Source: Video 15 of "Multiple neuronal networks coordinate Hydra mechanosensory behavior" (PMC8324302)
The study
The authors press on Hydra vulgaris in a microfluidic chamber, image calcium in neurons or muscle, and remove body regions to test which are needed for spontaneous and touch-evoked contractions.

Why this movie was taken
It belongs to the resection series, filmed 6–12 h after cutting. By its caption, this animal was bisected lengthwise from hypostome to basal disk, as a tissue-loss control that keeps both oral and aboral regions; the frames do not label the cut. Endodermal epitheliomuscular cells express the calcium sensor GCaMP7b (green, brighter when calcium rises). The dashed white circle, when shown, marks the valve (400 µm across) that presses on the animal at 22 psi; the dashed blue square is the whole-frame measuring region. Below are the stimulus trace (vertical lines, valve on) and the mean calcium trace; a vertical grey bar marks current time. Recording lasts 100 min, with stimulation from about 20 to 80 min (1 s on, 30 s off). Playback is about 100×. No scale bar.

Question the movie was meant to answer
What calcium activity do the epitheliomuscular cells of a lengthwise-bisected animal show before, during and after repeated mechanical stimulation?

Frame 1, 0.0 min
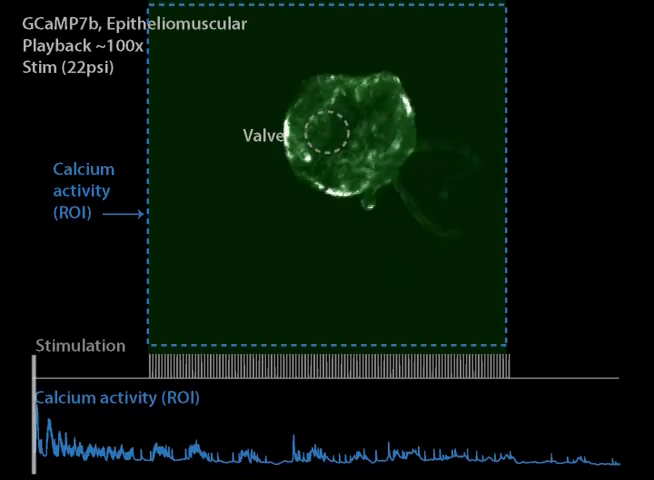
A Hydra's body wall is its muscle: two epithelial sheets, ectoderm and endoderm, lie back to back on a thin matrix, and their cells carry contractile processes, mainly longitudinal in ectoderm and circular in endoderm. From other work, a nerve net triggers contraction bursts, and gap junctions help spread excitation through each sheet, so calcium can rise across the body almost together. GCaMP7b here reports the endodermal cells. The experiment asks whether half an animal, cut lengthwise but keeping oral and aboral tissue, still fires spontaneously and answers pressure on its body wall.

Now, 6–12 h after cutting, the animal is a compact, rounded mass about three valve widths (roughly 1.3 mm) across, with no obvious body column. That fits a short half whose cut edges have probably curled together, though the cut is not visible. Two faint, slender appendages and a short knob leave one side; they look like extended tentacles, which would place the oral end there. Most of the endoderm is quiet, and the whole-frame calcium trace starts low, so the sheet is between firings. The brightest endoderm lies along the rim, where folded or edge-on tissue may add to the signal. The valve lies over the tissue but stays off until about 20 min, so any early activity is not valve-evoked.

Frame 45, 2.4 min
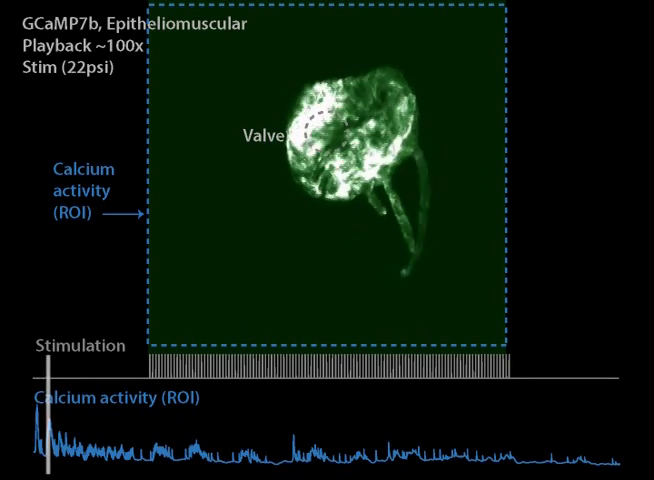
The half-animal fires spontaneously: its endoderm produces two body-wide calcium rises, near 0.4 and from 2.2 min, long before the first valve press. The first lights much of the sheet within about 13 s and fades over some 30 s, as expected for coupled epithelial cells driven together, probably by the nerve net. The second builds more slowly, over about 40 s, and it spreads from tissue that is already active at the tentacle bases to the flank by the valve. The mass scarcely shrinks, probably because it is already contracted.

Between these events most of the body quiets, but endoderm beside the tentacles stays active, and a weaker rise at 1.3 min recruits that side and little else. The nearer tentacle brightens from 1.8 min, before the second body-wide rise, so local oral activity can occur without whole-body firing; it may have triggered that rise, though order alone cannot prove it. The slender tentacles swing and brighten, which supports placing the oral end there; the knob lengthens and partly retracts, so it is probably a short tentacle too.

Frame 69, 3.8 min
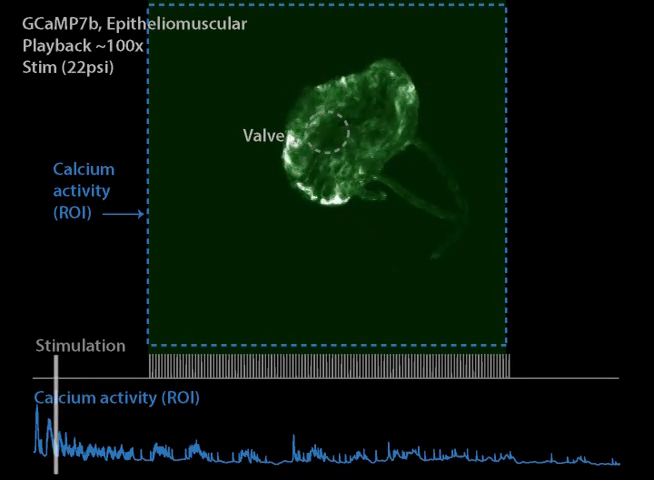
The half-animal is recovering from its second spontaneous firing: endodermal calcium stays high until about 2.9 min, then falls over most of the next minute. That is slower than the GCaMP sensor itself should decay, so the cells were probably either re-excited by several pulses of a contraction burst or slow to clear calcium; this sampling cannot tell which. Recovery is uneven. Endoderm beside the tentacle bases quiets first, the flank under the still-inactive valve follows, and a rim away from the tentacles remains bright, either from lingering local activity or from folded tissue.

Mechanical recovery differs between tentacles and body. The two long tentacles shorten by roughly a third by 2.9 min, then stretch out again by 3.8 min. The body does not relax with them: from 2.4 to 3.8 min it gets shorter between its tentacle side and the opposite flank and about a tenth wider across, as if the oral–aboral axis stays contracted after calcium has fallen. The tentacles are already dim when shortest, which fits slow relaxation after a calcium rise, or shortening driven by ectodermal longitudinal processes that this reporter does not show.

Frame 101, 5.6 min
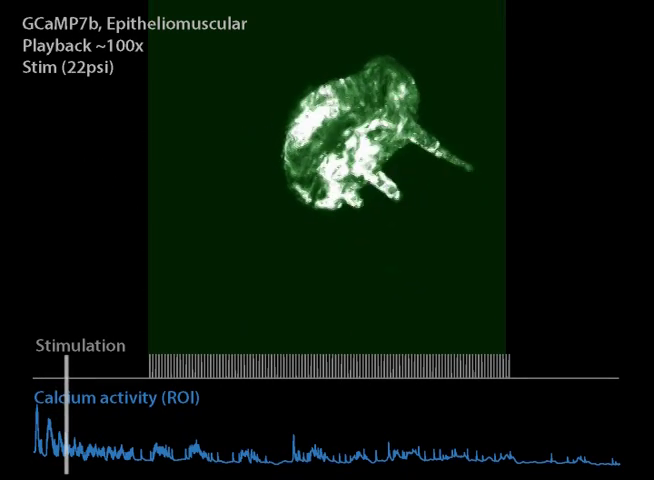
The half-animal fires spontaneously twice more, near 4.4 and 5.6 min, with the valve still off. Between these rises, its endoderm dims progressively and is nearly quiet again by 5.1–5.3 min. Recruitment is uneven: the flank by the valve and the tissue around the tentacle bases brighten most, while a central band and the far lobe respond less. Patchy coupling after the cut, or differences in tissue thickness and focus, could explain this.

The tentacles shorten abruptly with each rise, most strongly at 5.6 min; after the 4.4 min rise they re-extend within about 40 s. From other work, both layers can become active together in sustained contractions (PMC7452734), so ectodermal longitudinal processes probably overpower the endoderm's circular ones and shorten the tentacles. At 4.7 min the tentacles are still short but already dim, so calcium falls before they relengthen and compaction alone cannot explain their brightness.

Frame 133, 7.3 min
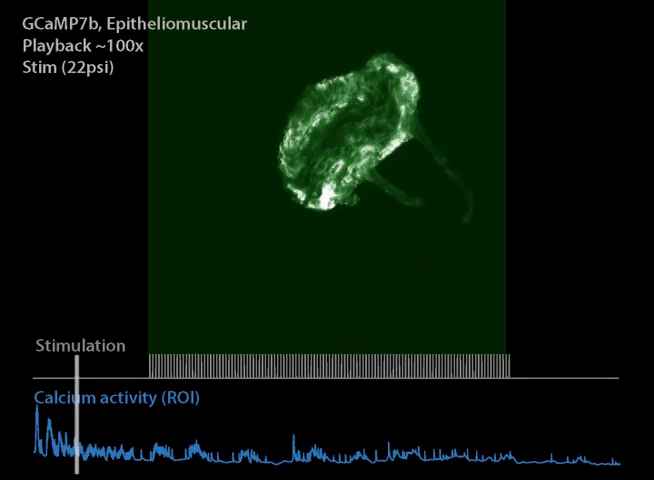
The half-animal completes one spontaneous firing, recovers, and fires again near 7.1 min, still without any valve press. The new event is weaker, but it recruits the same places, the flank and the tissue around the tentacle bases. Such repetition suggests a stable difference in how strongly these regions are driven or coupled, although fixed differences in tissue thickness would also repeat.

The tentacles recover faster than the body. By 5.8 min they are dim and largely re-extended, while body endoderm near their bases stays bright until about 6.2 min. The body may be clearing calcium more slowly or receiving further pulses. Between firings, the nearer tentacle shortens and brightens slightly at 6.4–6.7 min while the other stays long, so each can act separately; at 7.1 min both shorten together, fitting a shared drive. A patch beyond the nearer tentacle never quiets, through local activity or folded tissue, possibly healing.

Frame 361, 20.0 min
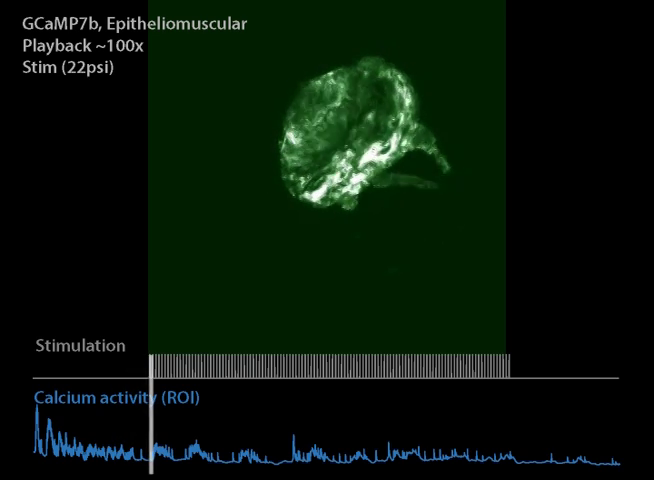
The half-animal's spontaneous activity becomes weaker but stays frequent. The trace shows dense small calcium rises in place of the early large ones, then a near-silent stretch from about 17 min, broken by one brief pulse near 18.4 min. Excitability may be settling after cutting and loading, though sensor bleaching could add to the falling amplitude. The quiet matters as a baseline: by 17.9 min most endoderm is dim, the far tentacle is fully extended and the body has rounded out.

The next activity starts before the valve does. Endoderm along the tentacle side brightens steadily from about 19.1 min and is already strong at 19.6–19.8 min, so the first press, at about 19.8 min, did not start it. A further step at 20.0 min, with the adjoining flank bright and the far tentacle short, follows that press by roughly 10 s and could be touch-evoked on top of a spontaneous rise. The far tentacle is then short and bright while the nearer is extended and dim, the reverse of 9.4 min, so the two can be activated separately. The patch beyond the nearer tentacle dims at times, as at 9.1–9.4 min, so its brightness is not just fixed folding.

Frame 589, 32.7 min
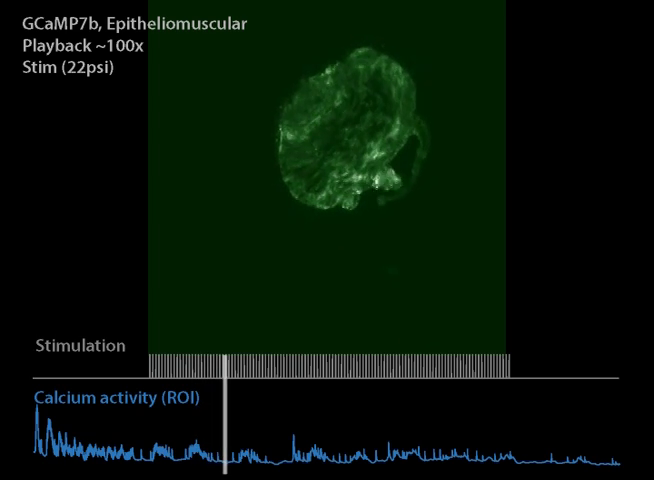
The half-animal keeps firing under repeated pressing, mostly in bouts. Calcium is high from about 20 to 23.5 min and again from about 27 to 30.5 min, with dim, quiet tissue near 25 and after 31.5 min. The valve's rhythm stays constant, so a slower internal cycle, such as changing nerve-net drive or epithelial recovery, probably sets when the tissue fires. Pressing may still trigger single pulses: a brief isolated one near 31.4 min comes within about 10 s of a press.

The second bout opens at both ends. At 27.1 min a bounded patch of endoderm opposite the tentacles lights up together with the knob and tentacle bases, both tentacles shorten, and the tissue between stays dim; a nerve-net drive reaching both ends is the likeliest link. The flank and the tentacle-side band remain the most active regions to 30.6 min. The body shortens between these two sides as the bout develops, from about 1.3 to 1.1 mm, and widens across, then relaxes again from about 32 min. If the tentacles mark the oral end, this is a longitudinal contraction, in which ectodermal processes outpull the circular endodermal ones. By 32.7 min the far tentacle is long and dim, while the nearer remains a short stub with active endoderm at its base.

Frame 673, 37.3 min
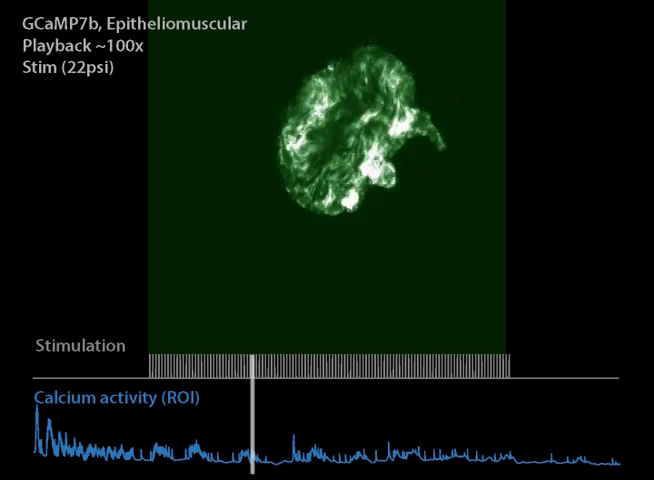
The half-animal starts a third bout of firing after several minutes in which continued pressing evoked little. Through 34.9 min its body stays round and dim, apart from one brief trace pulse near 34.0 min, about 10 s after a press; then calcium rises in steps from about 35.0 min. With the valve's rhythm unchanged, this strengthens the idea that a slower change in excitability gates the bouts; each press may still time single pulses within them.

Recruitment builds in steps. At 35.1 min the flank and tentacle-side band glow weakly; by 35.6–35.8 min a compact patch opposite the tentacles, the same place that opened the previous bout, and the tentacle bases are bright while the tissue between is dim; by 37.3 min activity extends along the flank and the body narrows toward its tentacle side. This takes minutes, too slow for one conducted epithelial wave, so successive pulses probably recruit more cells or sum their calcium.

The far tentacle, still long at 35.1–35.3 min, is short and bright by 35.6 min, before the body narrows clearly, and stays short as its base brightens most at 37.3 min.

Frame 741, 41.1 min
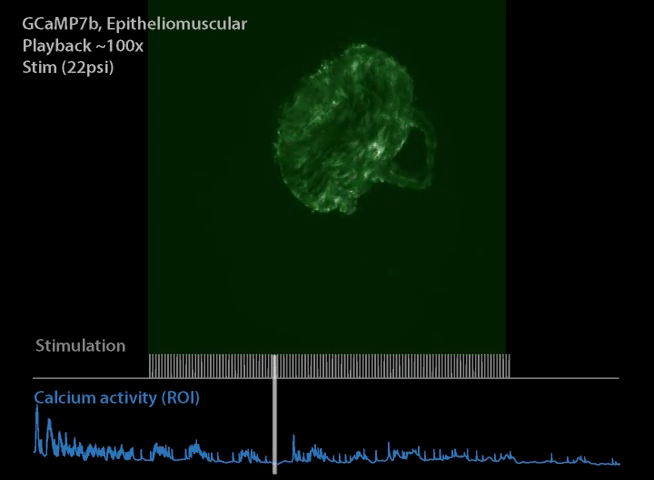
The half-animal's third bout peaks at about 38.2 min and then ends although the valve keeps pressing, so its endoderm returns to a quiet, relaxing state. Calcium declines over about two minutes and is at baseline by roughly 40.2 min, with only isolated small pulses in the trace. Several more presses pass without restarting the bout, which again fits a slow internal change in excitability, though receptor adaptation could contribute.

Shutdown is patchy. Flank endoderm fades first, while clusters on the tentacle side stay active longer; two small patches there still glow at 40.5–40.7 min. Spots in the central band light briefly, at 37.8 and again at 39.8 min, suggesting a few cells firing alone, so calcium need not spread through the sheet. By 41.1 min nearly all the endoderm is dim and the body is rounder.

The tentacles act independently. The far one is long and dim at 37.8 min, short at the 38.2 min peak, long again by 39.8 min, then shortens and brightens alone at 40.5 min and re-extends within about 40 s. The nearer is extended at 39.3 min, a stub at 39.8 min and extended again by 40.2 min.

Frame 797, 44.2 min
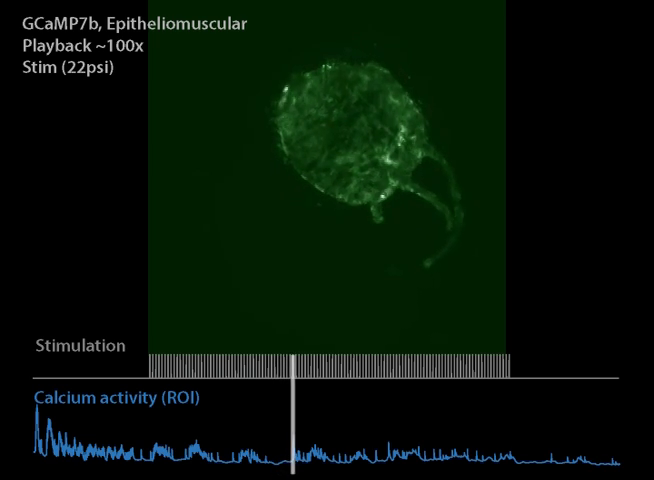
The half-animal stays in its quiet phase and relaxes further while about six more presses go by. The calcium trace remains near baseline, so these presses evoke no sustained body-wide firing. A sharp rise coincides with 44.2 min or follows at once, but most endoderm is still dim in this frame, so its onset is not captured.

As quiet lasts, the indented tentacle side fills out and the body becomes an egg shape tapering toward the tentacles. The nearer tentacle and the short knob lengthen gradually, whereas the far tentacle extends by roughly half between 43.2 and 43.7 min, probably as its longitudinal processes let go.

Local activity persists at the oral end. A patch near the knob flares at 43.2 min and fades by 43.7 min without recruiting the sheet. A row of bright cells then crosses behind the tentacle bases. Its circular processes may be narrowing this end and helping it lengthen, though the row could be partly folded tissue.

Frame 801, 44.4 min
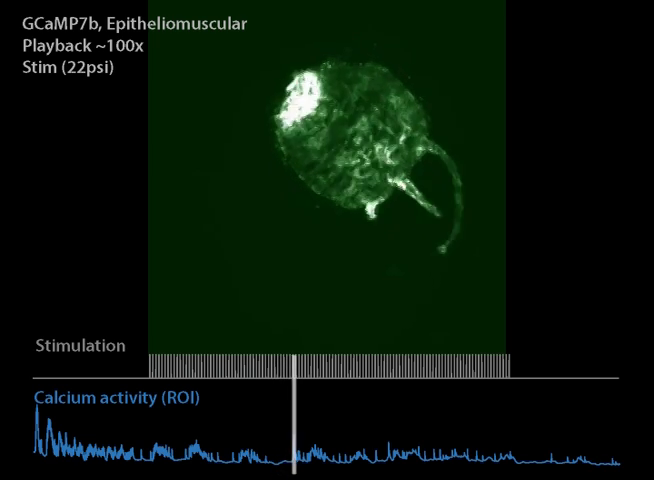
The half-animal breaks its quiet with a very strong but local firing. Within about 13 s, a patch of endoderm roughly one valve width across saturates at the end opposite the tentacles, probably the aboral end. A few cells at its edge were already bright at 44.2 min, so excitation may have spread from them. The sharp border suggests that the patch's cells are well coupled or driven together, while neighbouring cells are not recruited. Weaker versions of this patch lit near the openings of the two previous bouts, at 27.1 and 35.6 min, so it is a recurrent site.

The oral end joins in, as it did then. The knob and nearer tentacle brighten and shorten, the latter by roughly a quarter, and nearby body endoderm brightens moderately, while tissue between the two ends stays mostly dim. From other work, neurons of the contraction-burst circuit run the length of the body (PMC11452936), so a nerve signal could reach both ends without a visible epithelial wave, though this sampling could miss one. The body has not yet shortened. A press falls at about 44.3 min, within some 10 s of this view, so touch may have triggered the firing; the patch lies just beside the valve position shown earlier, not under it, so direct squeezing does not explain it. Spontaneous firing and wound-related excitability remain possible.

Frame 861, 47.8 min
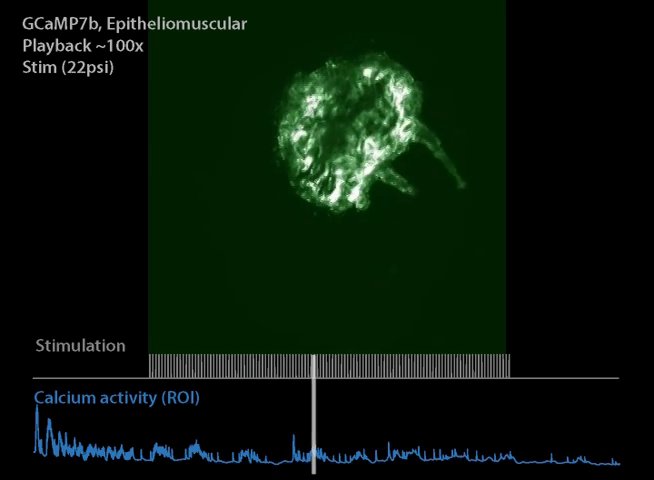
The half-animal's strong local firing proves brief, and a broader bout builds about two minutes later. The patch opposite the tentacles has already faded by 44.7 min, whereas the knob and nearer tentacle base stay bright a little longer. Both tentacles are shorter then, so contraction outlasts the calcium peak in the patch. By 45.6 min the endoderm is quiet and the tentacles are re-extending.

Small foci appear by 46.2 min along the tentacle-side flank, near the knob and on the opposite rim, and smoulder for a minute while both tentacles reach their longest at 46.7 min. At 47.3 min the patch opposite the tentacles, the knob and both tentacles light up together, and by 47.8 min most regions fire strongly, the tentacle side indents and both tentacles shorten. This sequence suggests that excitability rises locally before a shared drive, probably from the nerve net, recruits both ends and then most of the sheet. The centre stays dim, through weak recruitment or thinner tissue. This bout's start has no clear tie to a press.

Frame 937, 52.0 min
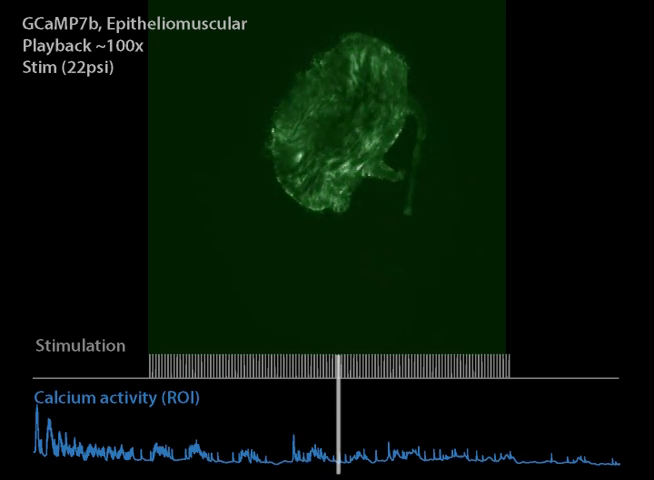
The half-animal's fourth bout ends while about eight more presses go by, so continued pressing again fails to sustain body-wide firing. At 48.5 min the tentacles are short and the knob and nearer tentacle base fire strongly. By 49.2 min both tentacles are re-extending, although the knob and a patch on the opposite flank are still very bright, so body endoderm stays locally active after the shared drive has weakened. The flank and knob fade next; cells at the nearer tentacle base persist longest, to about 51.3 min. The body shortens between its tentacle side and the opposite flank, from about 1.4 to 1.2 mm by 49.2 min, and widens into an oval. It keeps that shape as calcium falls to baseline, so contraction outlasts the endodermal calcium by minutes.

A brief contraction interrupts the decline: at 51.1 min the far tentacle is bright and about half its former length, and the nearer one soon becomes a bright stub, while most of the body stays dim. The trace shows a small pulse then, about 8 s after a press, so touch may have evoked it, with the nerve net driving the tentacles. By 52.0 min the far tentacle is long again, the nearer only partly.

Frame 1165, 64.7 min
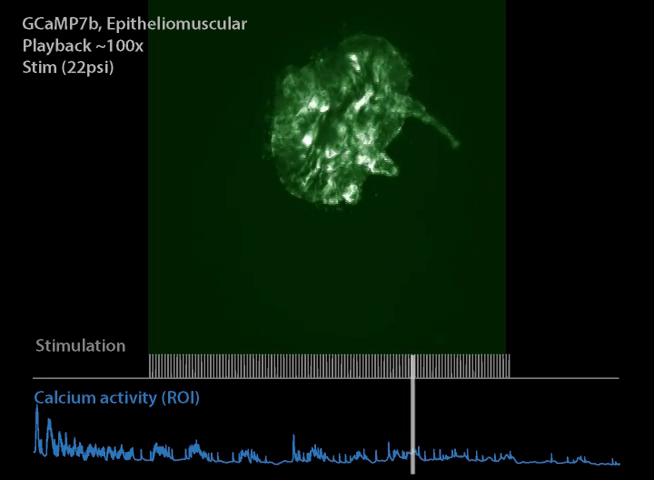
The half-animal goes through a fifth bout, a deep relaxation and then a renewed, patchier firing, while about 25 presses arrive at a constant rhythm. The bout begins at the oral end: endoderm near the knob is already bright at 54.1 min, while both tentacles are still extended. By 56.2 min the tentacle-side flank fires strongly, the body narrows and the tentacles shorten, so a shared drive has probably recruited what was local activity. Cells near the nearer tentacle stay active longest, to 58.3 min. At 60.4 min the body is long and dim, with tentacles and knob extended.

The patch opposite the tentacles then fires again, at 60.7 min, with the tentacle bases brightening and the middle dim; a press came about 12–17 s earlier, and all the clear isolated pulses in the trace over this interval peak in the half-cycle after a press. The patch glows once more near 62 min. From 63.8 min tentacles, knob and patch fire together, and by 64.7 min bright clusters are scattered across the sheet, with both tentacles about half their length at 62.6 min. Such a mosaic suggests that coupling does not equalise calcium, probably because cells differ in drive or excitability. Clusters in the central region now brighten strongly, so thin tissue alone cannot explain its usual dimness.

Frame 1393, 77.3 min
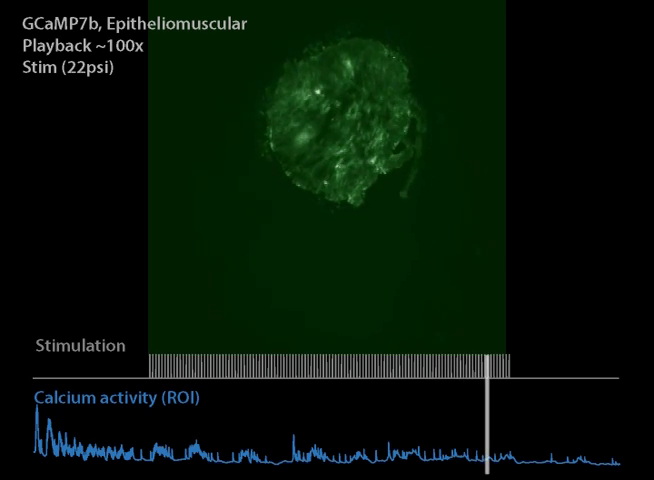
The half-animal winds down from its scattered firing through shifting activity, while about 24 presses arrive. The trace shows small sharp pulses on a low, slowly falling level, fewer than the presses and less clearly grouped into bouts than before. Their timing is not random: from 65.7 to 75.7 min the clear pulses come at one, two or more press intervals, each within about 15 s after a press. Touch therefore probably evokes many of them, though most presses still recruit little endoderm; fatigue, adaptation or a spontaneous cycle may set which ones succeed.

The strongest events are broad. At 65.8 min the patch opposite the tentacles and the tentacle-side band fire together, at 68.2 min the band and the far tentacle, and at 72.0 and 73.6 min the opposite flank, centre, knob and nearer tentacle base. Between them activity is local, at the nearer tentacle's base at 68.9, the knob and nearer tentacle at 71.0, and the tentacle-side band at 75.2 min. These are probably separate events rather than one travelling wave.

The nearer tentacle is bright yet extended at 68.9 min and a bright stub at 71.0, so endodermal calcium does not by itself specify shortening. The first view may catch contraction onset, or circular processes acting without strong ectodermal drive. By 77.3 min the body is round and mostly dim and the far tentacle is long, so the tissue has relaxed although pressing continues.

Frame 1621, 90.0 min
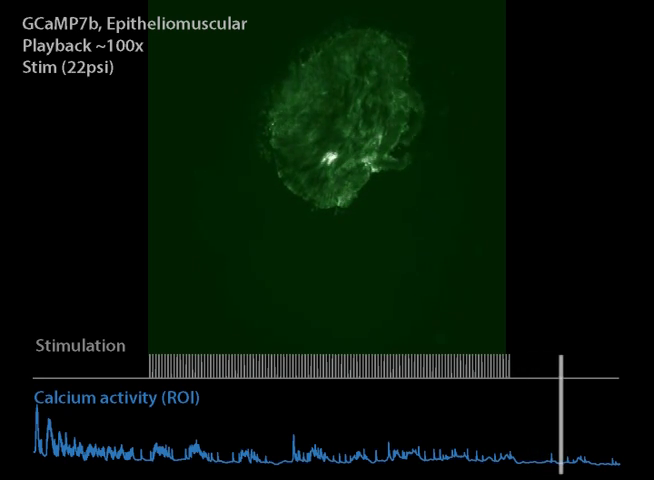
The half-animal loses its frequent small body-wide pulses once pressing ends, yet its endoderm keeps firing locally at the oral end. The last burst spans the end of pressing at about 81.2 min and is strongest near 81.8: scattered body cells, the knob and the nearer tentacle brighten, the far tentacle is about half its 79.4 min length, and the body narrows. The trace then stays almost flat until a small pulse near 88.3 min. Together with the earlier tie between isolated pulses and presses, this loss supports touch having triggered many of them, although spontaneous quiet spells also occurred.

A flat whole-frame average does not mean silence. Cells near the nearer tentacle's base are active at 83.7 min, a patch by the knob at 85.8, both strongly from 87.3 to 89, and a small focus remains at 90.0. Local excitability is therefore independent of ongoing pressing, possibly reflecting oral tissue properties or healing. The far tentacle shortens by 85.7 min, re-extends by 86.6, and shortens and brightens again at 87.3 and 88.4 together with the nearer one, so spontaneous, shared motor drive persists too.

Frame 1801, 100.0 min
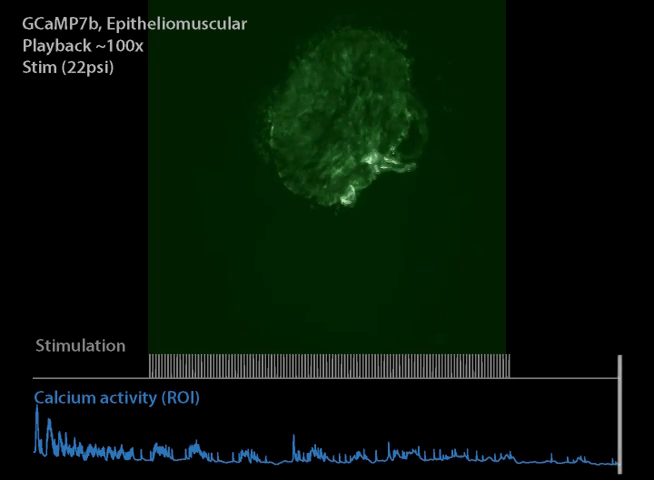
The half-animal ends with sparse, mostly local endodermal firing and no return of the early large rises, about 20 min after the last press. The trace shows only small pulses near 91, 93–94 and 98.9 min. The active sites change: a patch on the flank opposite the tentacles brightens at 93.3 min and is dim by 95.0, the nearer tentacle flares as a stub at 94.3, cells at its base and along the adjoining band follow at 96.7, and the knob and nearer tentacle fire at 100.0. So local firing is no longer confined to the oral end. One weak event is shared: at 98.9 min the patch opposite the tentacles, the centre, both tentacle bases and the knob brighten together for less than 15 s, so the two ends can still be recruited jointly without touch. The nearer tentacle is a stub at 95.0 but bright and extended at 100.0, another case of calcium without obvious shortening, perhaps at contraction onset.

Overall, half an animal with both ends retains spontaneous firing and contraction. It also appears to answer touch: during pressing its clear isolated pulses came consistently within about 15 s after a press, and they thinned when pressing stopped. Most presses went unanswered, and the slower bouts ran on their own schedule.

